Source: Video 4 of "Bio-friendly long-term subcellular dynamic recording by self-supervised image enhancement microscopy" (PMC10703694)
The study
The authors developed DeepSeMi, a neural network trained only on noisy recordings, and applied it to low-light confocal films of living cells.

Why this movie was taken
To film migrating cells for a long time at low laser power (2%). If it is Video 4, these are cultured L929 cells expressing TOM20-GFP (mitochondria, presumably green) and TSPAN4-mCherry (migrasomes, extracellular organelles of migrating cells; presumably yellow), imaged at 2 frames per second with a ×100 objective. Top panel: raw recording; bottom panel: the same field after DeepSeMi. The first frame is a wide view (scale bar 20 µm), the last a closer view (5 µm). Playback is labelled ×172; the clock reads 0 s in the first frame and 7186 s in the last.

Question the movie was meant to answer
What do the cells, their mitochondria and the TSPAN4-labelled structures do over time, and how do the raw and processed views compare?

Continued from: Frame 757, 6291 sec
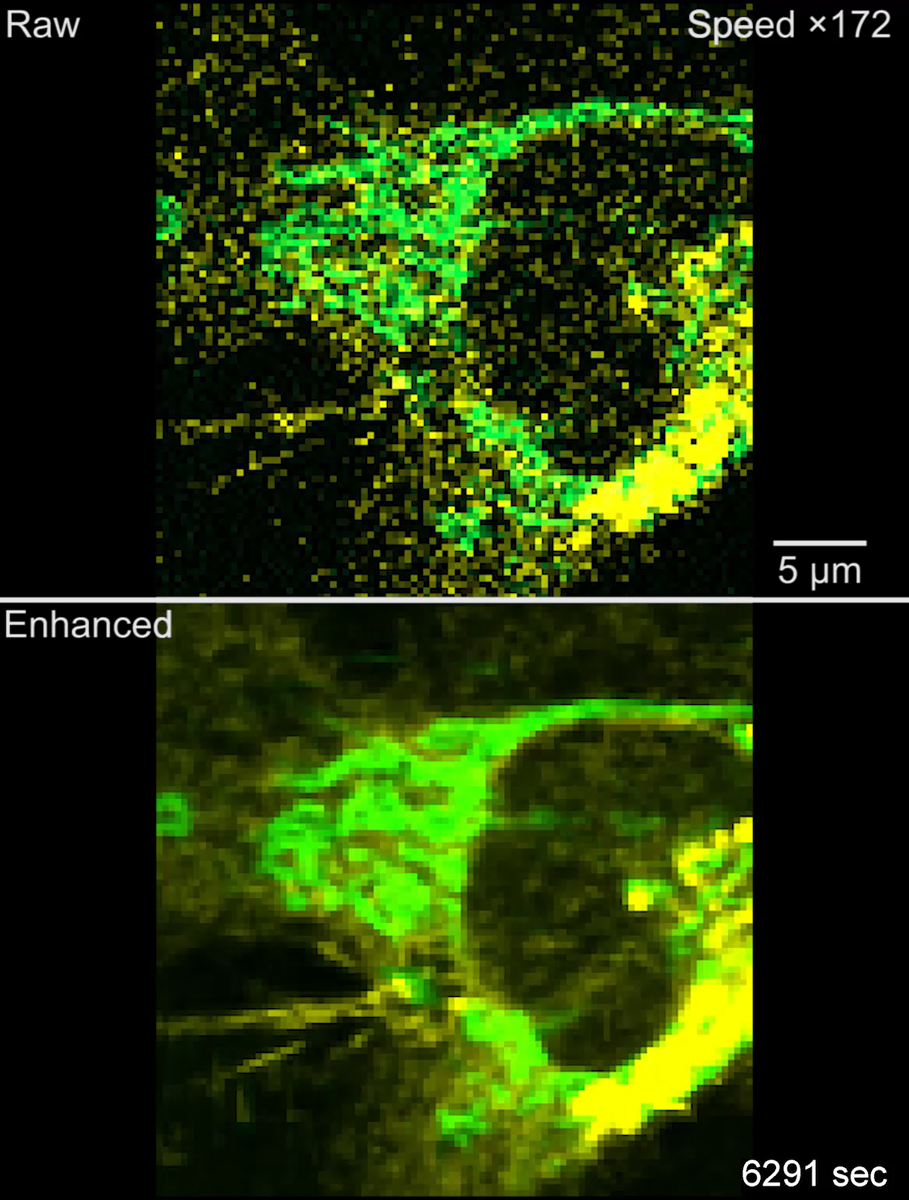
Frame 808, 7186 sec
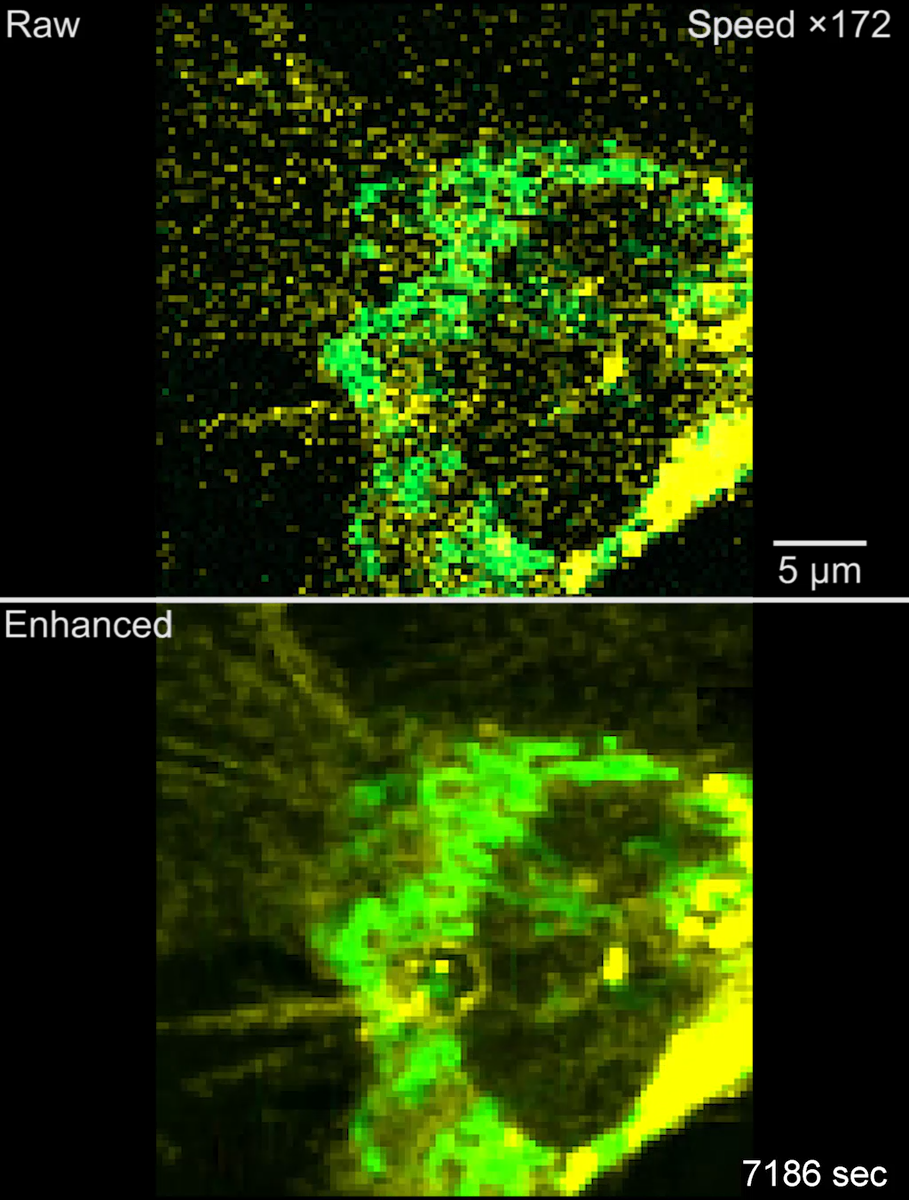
The second cell is folding its membrane around the end of the thin process while giving up its fan-side front. A TSPAN4-lined loop around the process's TOM20 segment is partly formed by about 6460 s, becomes a ring about 3–4 µm wide by about 6670 s and persists. The segment moves only 1–2 µm inward, and the nucleus, after advancing 1–2 µm, looks indented beside it. Partial engulfment is possible, so simple passage over or under now seems incomplete. The fibres still run up to the ring, however, so an open invagination fits as well. Single raw images are too noisy to show the ring, but several raw images summed together do.

A fan-side mitochondrial tubule reaches outward by 6566 s, then the network recoils, mostly after 6876 s. Straight fibres emerge where the lamella thins, consistent with contractile withdrawal. Mitochondria spread through the lower lobe and, by 7186 s, crowd the ring's outer side, nearly closing the earlier gap. A TOM20-positive line crosses the nucleus clearly from about 6670 s, after fainter traces, probably mitochondria in a nuclear fold, suggesting that the nucleus is being deformed as the cell re-elongates.

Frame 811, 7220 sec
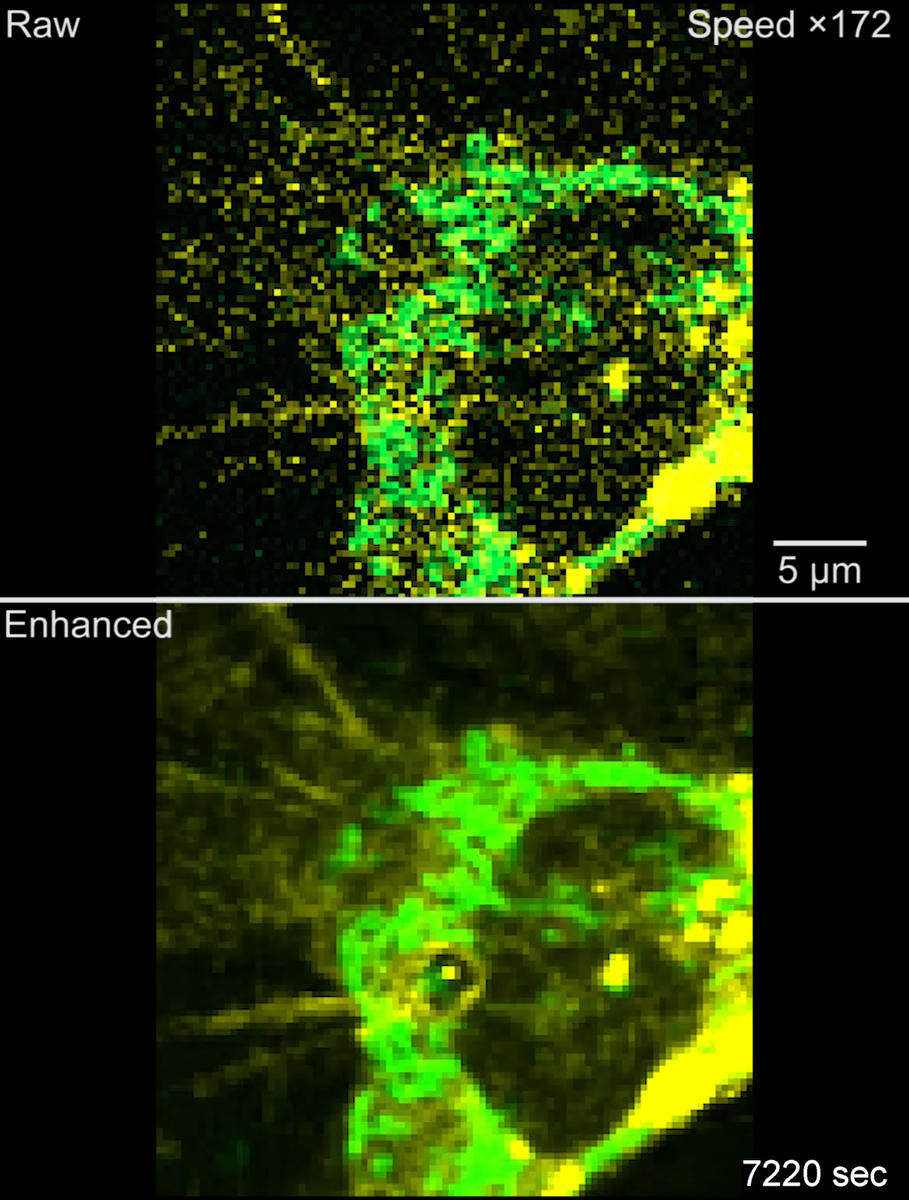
The second cell barely changes in these last 34 s, apart from its mitochondria closing ranks around the end of the thin process. The upper and lower mitochondrial groups, nearly joined at 7186 s, now form a continuous TOM20-positive band along the ring's outer side, and its outermost bulge draws in by roughly 1 µm. Short-range transport probably bridged the gap; fusion is possible, but closely packed mitochondria would look the same.

The TSPAN4-lined ring keeps its size and place, with a TSPAN4 spot and weak TOM20 signal inside, and fibres still run toward it. It therefore looks like a stable fold or partial engulfment rather than a passing ruffle, though the raw signal cannot show whether it is closed. The nucleus, the TOM20 line across it and the TSPAN4 spot over it hold nearly still.

On the fan side, straight fibres stand out slightly more, which fits continued lamella withdrawal, but the change is small and rests mainly on the denoised view.

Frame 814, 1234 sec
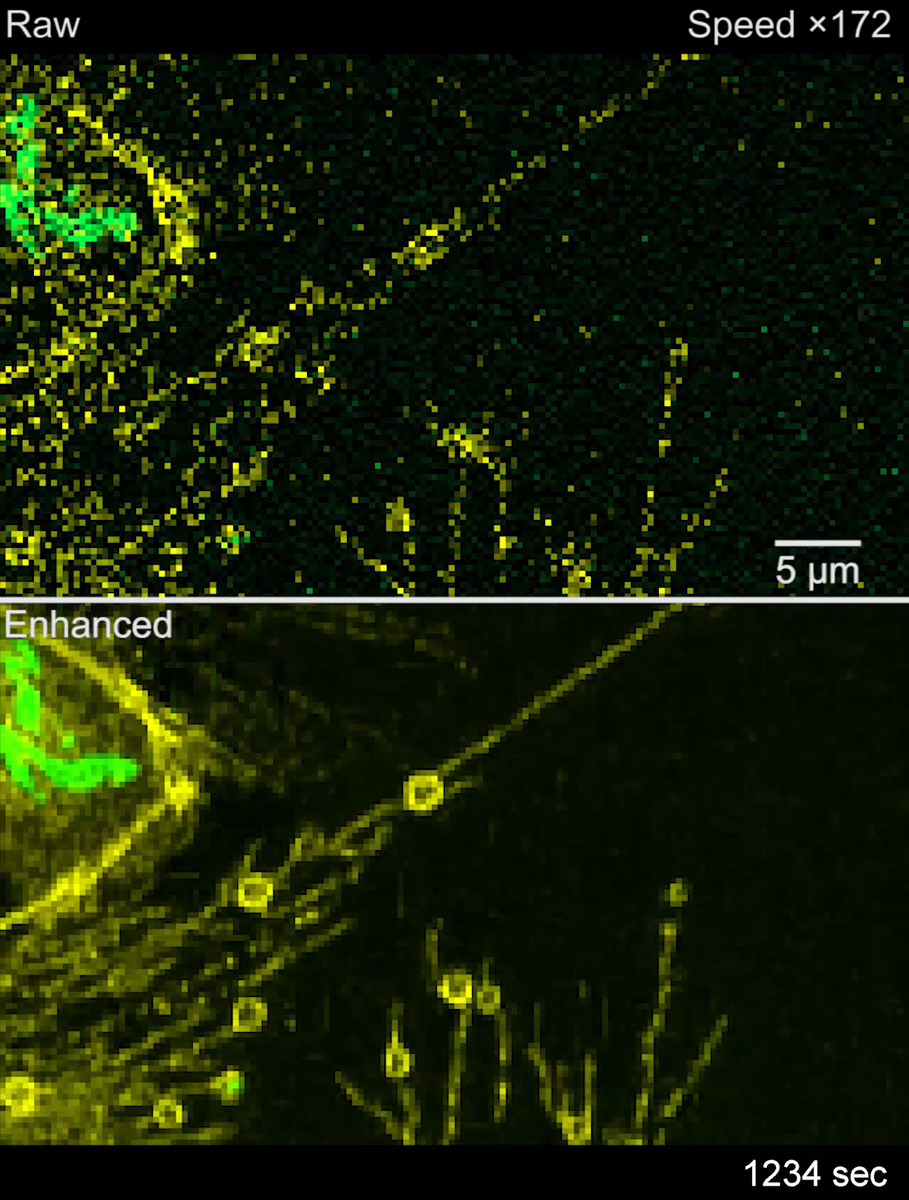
This is a jump back to 1234 s, so nothing here continues from 7220 s. The close-up shows the larger cell's rear process starting over its old fan, just before the reach noted from about 1340 s. TSPAN4-rich ridges converge on a bright corner, probably folded or tensioned membrane held at an adhesion. A mitochondrial branch ends about 3 µm short of the corner, so membrane already leads the organelles.

Around the process, hollow migrasomes up to about 2 µm wide sit at fibre tips and along fibres. One lies where a straight fibre about 20 µm long meets branching ones, and in other work such intersections, like tips, favour migrasome growth (PMC11473597).

One small migrasome near the process carries a TOM20 spot, present in the raw view too. The wide view already shows it there at 0 s, and neighbouring migrasomes lack such a spot. In other work, L929 cells under mitochondrial stress export damaged mitochondria in migrasomes (mitocytosis; PMC9023195), so this may be such cargo, loaded before filming began. A fragment lying just above or below it is not excluded.

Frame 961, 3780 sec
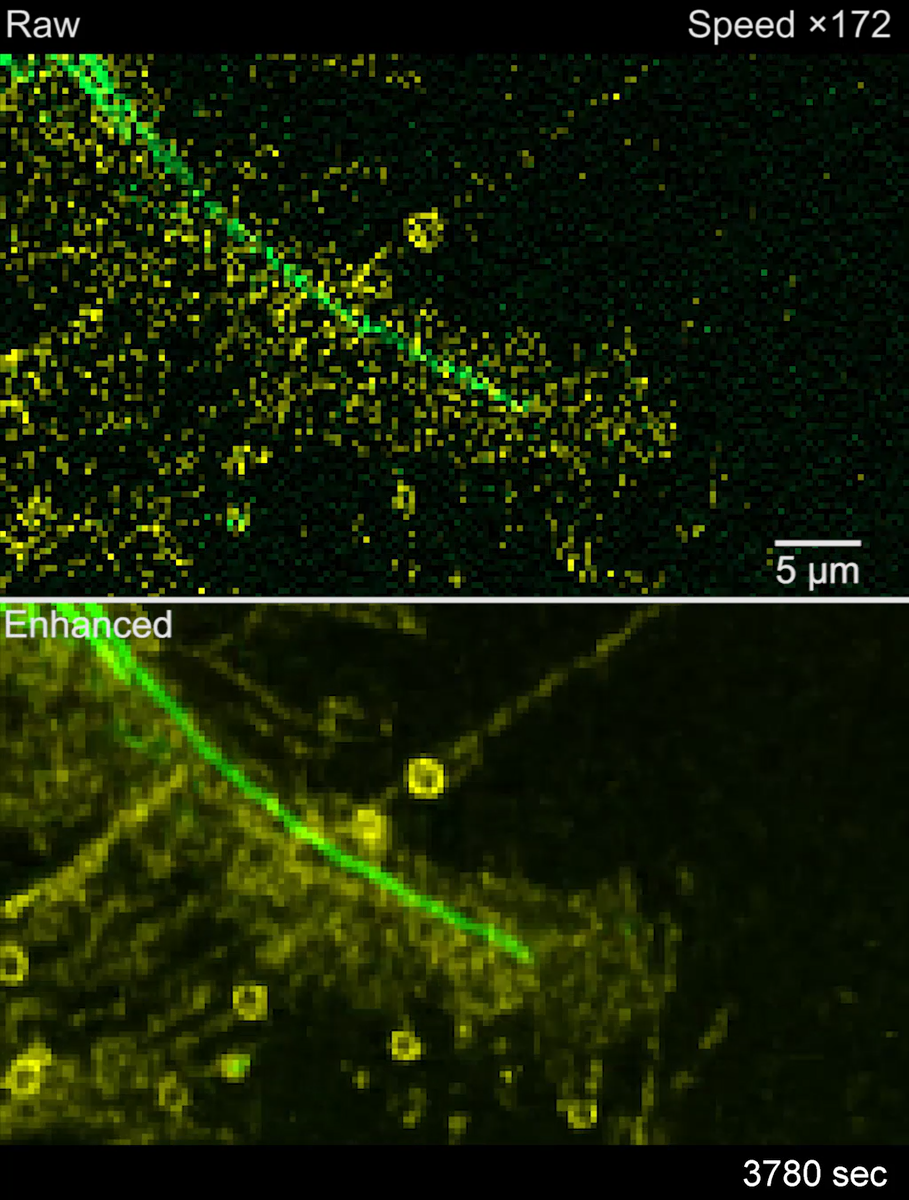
The larger cell's process is advancing over its old fan, with membrane leading and mitochondria following in fits and starts. The TSPAN4-marked lamella travels nearly 30 µm, about half of it by 2094 s, then slows, as expected of adhesion-supported actin protrusion. One converging ridge disperses while the other holds its line beneath the process, so it is probably an anchored fibre or fold.

The lamella apparently sweeps a migrasome about 8 µm along its fibre between 1682 and 2094 s; it then drifts slightly back and stays beside the process. Another is lost from view as the edge arrives around 2954 s, but rupture, uptake and overlap look alike. The large ring at the fibre junction holds its place.

Mitochondria reach far into the process by 2507 s, part by 2954 s, then look continuous by 3780 s as one thin thread. Transport with fusion or end-to-end contact could explain this.

The TOM20 spot stays with its anchored migrasome for 42 minutes, strengthening, though not proving, the case for mitochondrial cargo.

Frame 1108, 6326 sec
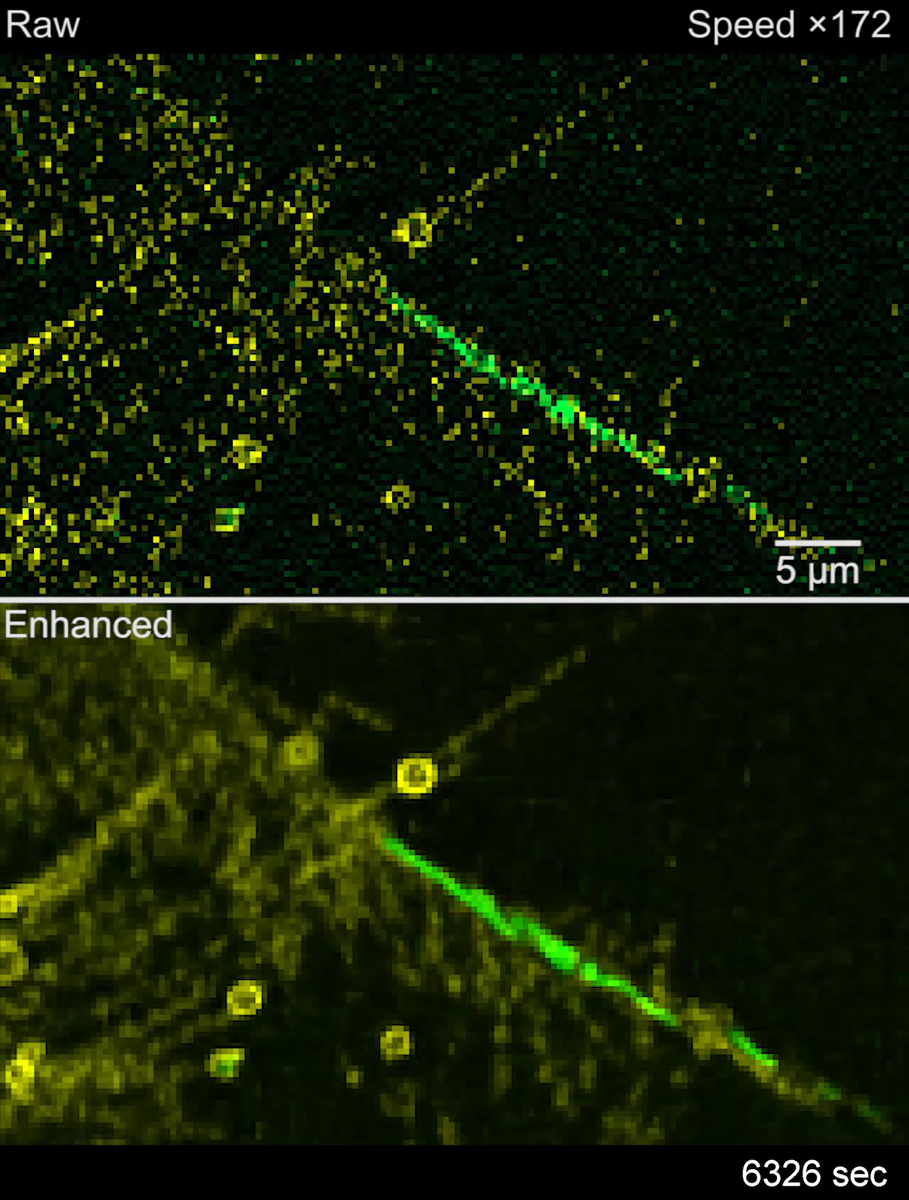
The larger cell's process is turning from a spreading front into a thin, mitochondria-poor tail. The tip lamella still gains about 8 µm between roughly 4800 and 5260 s before it narrows. Behind it, the continuous mitochondrial thread parts by 4193 s and the gap widens to about 20 µm by 5053 s, so the mitochondria separate while the tip is still advancing. The near group withdraws bodyward, while the outer group clumps in the broad tip, then stretches into a line roughly 30 µm long by 5466 s as the lamella narrows, and slides about 9 µm bodyward after 5878 s. These opposing reversals suggest motor transport, though fission may have made the gap.

The narrowed process leaves comb-like TSPAN4 fibres on its underside, consistent with contraction against lasting adhesions. The migrasome the lamella once swept outward moves back about 6 µm, mostly after 5053 s, as the process's edge recedes, so it is probably tethered to it. The junction ring hardly moves.

The TOM20-bearing migrasome keeps its spot for 85 minutes of this close-up, making a chance overlap with a moving mitochondrion unlikely.

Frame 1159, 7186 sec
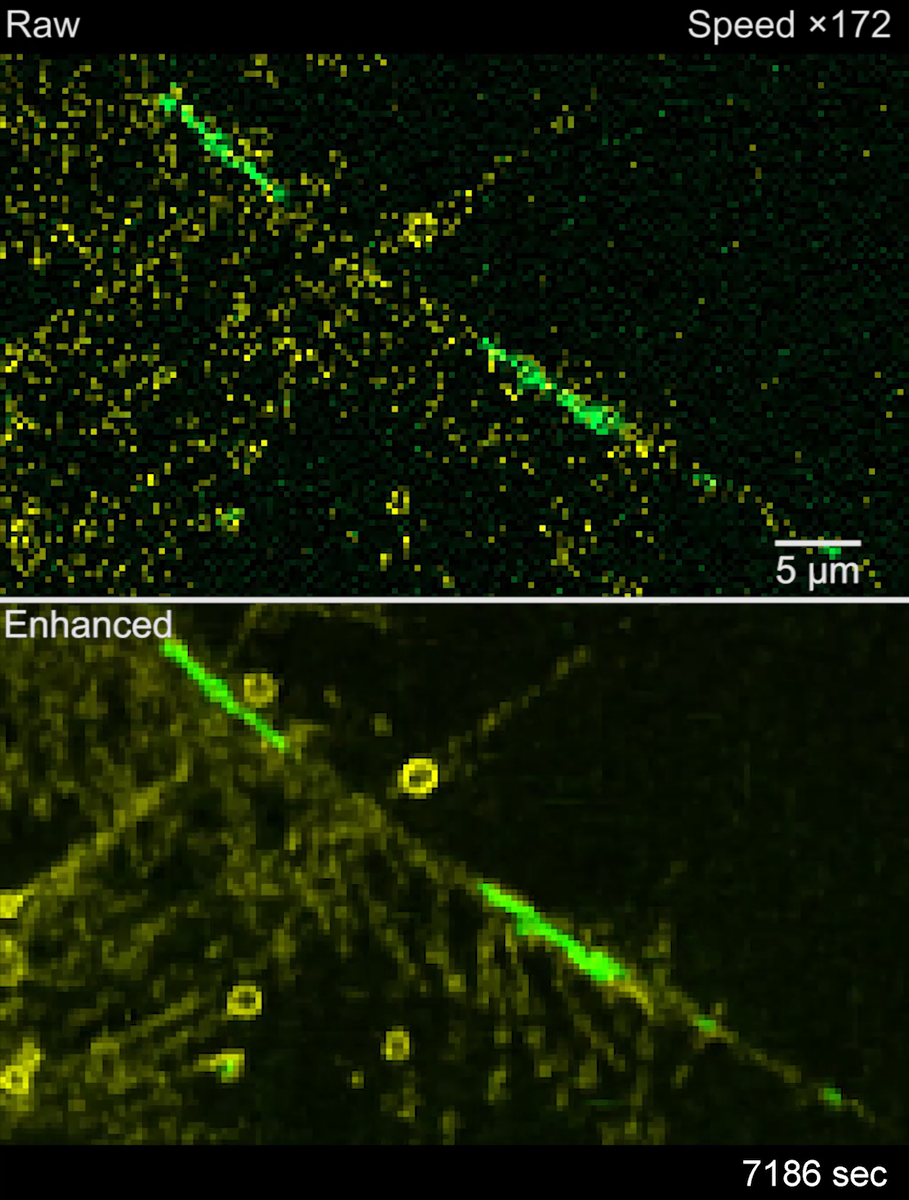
The larger cell is sorting the mitochondria stranded in its narrowed process: one group travels bodyward while the other stays anchored. The nearly continuous TOM20 strand parts by 6463 s. Its near group moves about 9 µm by 6601 s, almost pauses until 6876 s, then gains another 5 µm or so, opening a gap of about 14 µm. The outer group holds its place, with small, separate TOM20 spots between it and the tip. Stop-and-go motion, with a stationary neighbour, suggests dynein-driven runs along microtubules. Fission probably released the group, but parting of mitochondria touching end to end would look the same.

The migrasome beside the process drifts only about 4 µm bodyward, and the mitochondria overtake it. They are therefore not simply carried by receding membrane, which probably drags the tethered migrasome.

The comb-like fibres stand out more, while the junction ring stays anchored. The TOM20-bearing migrasome keeps its spot, now for 99 minutes of this close-up.

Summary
Two migrating cells, apparently L929 fibroblasts, keep choosing between competing protrusions. Their membrane usually advances first and mitochondria follow. Withdrawing edges leave TSPAN4-marked retraction fibres, probably because contraction peels membrane off lasting adhesions.

The larger cell moves away from its old fan, mostly before about 2700 s; both starting lobes collapse into new fibres and a fresh lamella replaces them. From about 1340 s its rear process grows back over the first fan. The mitochondria in it part from about 4190 s, yet its tip advances until about 5300 s and only then narrows. A new lobe competes with it from about 5500 s.

The second cell leaves its long axis after 3885 s, sends a lamella fanward from about 5360 s and withdraws it after 6900 s. Its mitochondria explore and recoil faster than the nucleus moves, suggesting microtubule transport.

The second cell's old fibres have two fates. Its outermost fibres break into rows of puncta between about 600 and 1000 s, resembling retractosomes (PMC11473597). On the rest, migrasomes swell at discrete sites between about 600 and 4200 s on the wide-view clock, while the fibres dim. This fits membrane and TSPAN4 flowing into them, although bleaching may contribute. Most migrasomes stay anchored unless a cell edge displaces them.

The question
The movie answers the descriptive question clearly. The wide views (0–7221 s) show migration and repolarisation, the fibre close-up shows migrasome growth, and the other close-ups (1234–7220 s) show mitochondria extending, parting and withdrawing and two cells meeting. The fibre close-up's printed clock (3040–7134 s) probably runs about 2440 s fast, because its fibres match the wide view at about 600–4690 s.

Mechanisms are only partly answered, because actin, microtubules and motors are unlabelled. The raw view confirms cell bodies, mitochondria, larger migrasomes, the breakage of the outer fibres and, when several images are summed, the membrane ring around the thin process. Single fibre breaks in dense regions and lamella texture rest mainly on the denoised view, and no high-light reference tests them. Continued motility is compatible with gentle imaging but lacks a control. The two-hour clock and cell contacts fit Video 6 better than Video 4, and the files numbered after this one appear to hold the 12-hour and retractosome films, so the numbering is probably shifted.

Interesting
1. One migrasome carries a TOM20 spot from 0 to 7186 s, while its neighbours lack one. It may hold exported mitochondrial material (mitocytosis). Moderately confident: the spot is in the raw view too and stays for two hours, but its entry came before filming. Test with a matrix marker, a membrane-potential dye and correlative electron microscopy.

2. A TSPAN4-lined ring encloses the TOM20-bearing end of the thin process from about 6670 s, beside an indented nucleus. The second cell may be partially engulfing the process, or holding it in an open fold. Moderate confidence in the ring, low in engulfment. Test with differently labelled cells, z-stacks, and a membrane-impermeant dye to see whether the pocket is open.

3. Neighbouring fibres turn into small puncta or into migrasomes, and only some TSPAN4 spots become migrasomes; one fades without forming a ring. A domain may need enough tetraspanin, cholesterol or adhesion to mature. In other work cholesterol is needed for migrasomes but not retractosomes (PMC11473597). Moderate confidence in the two fates, low in their cause. Test by tracking many spots while varying TSPAN4 level, cholesterol and integrin ligand.

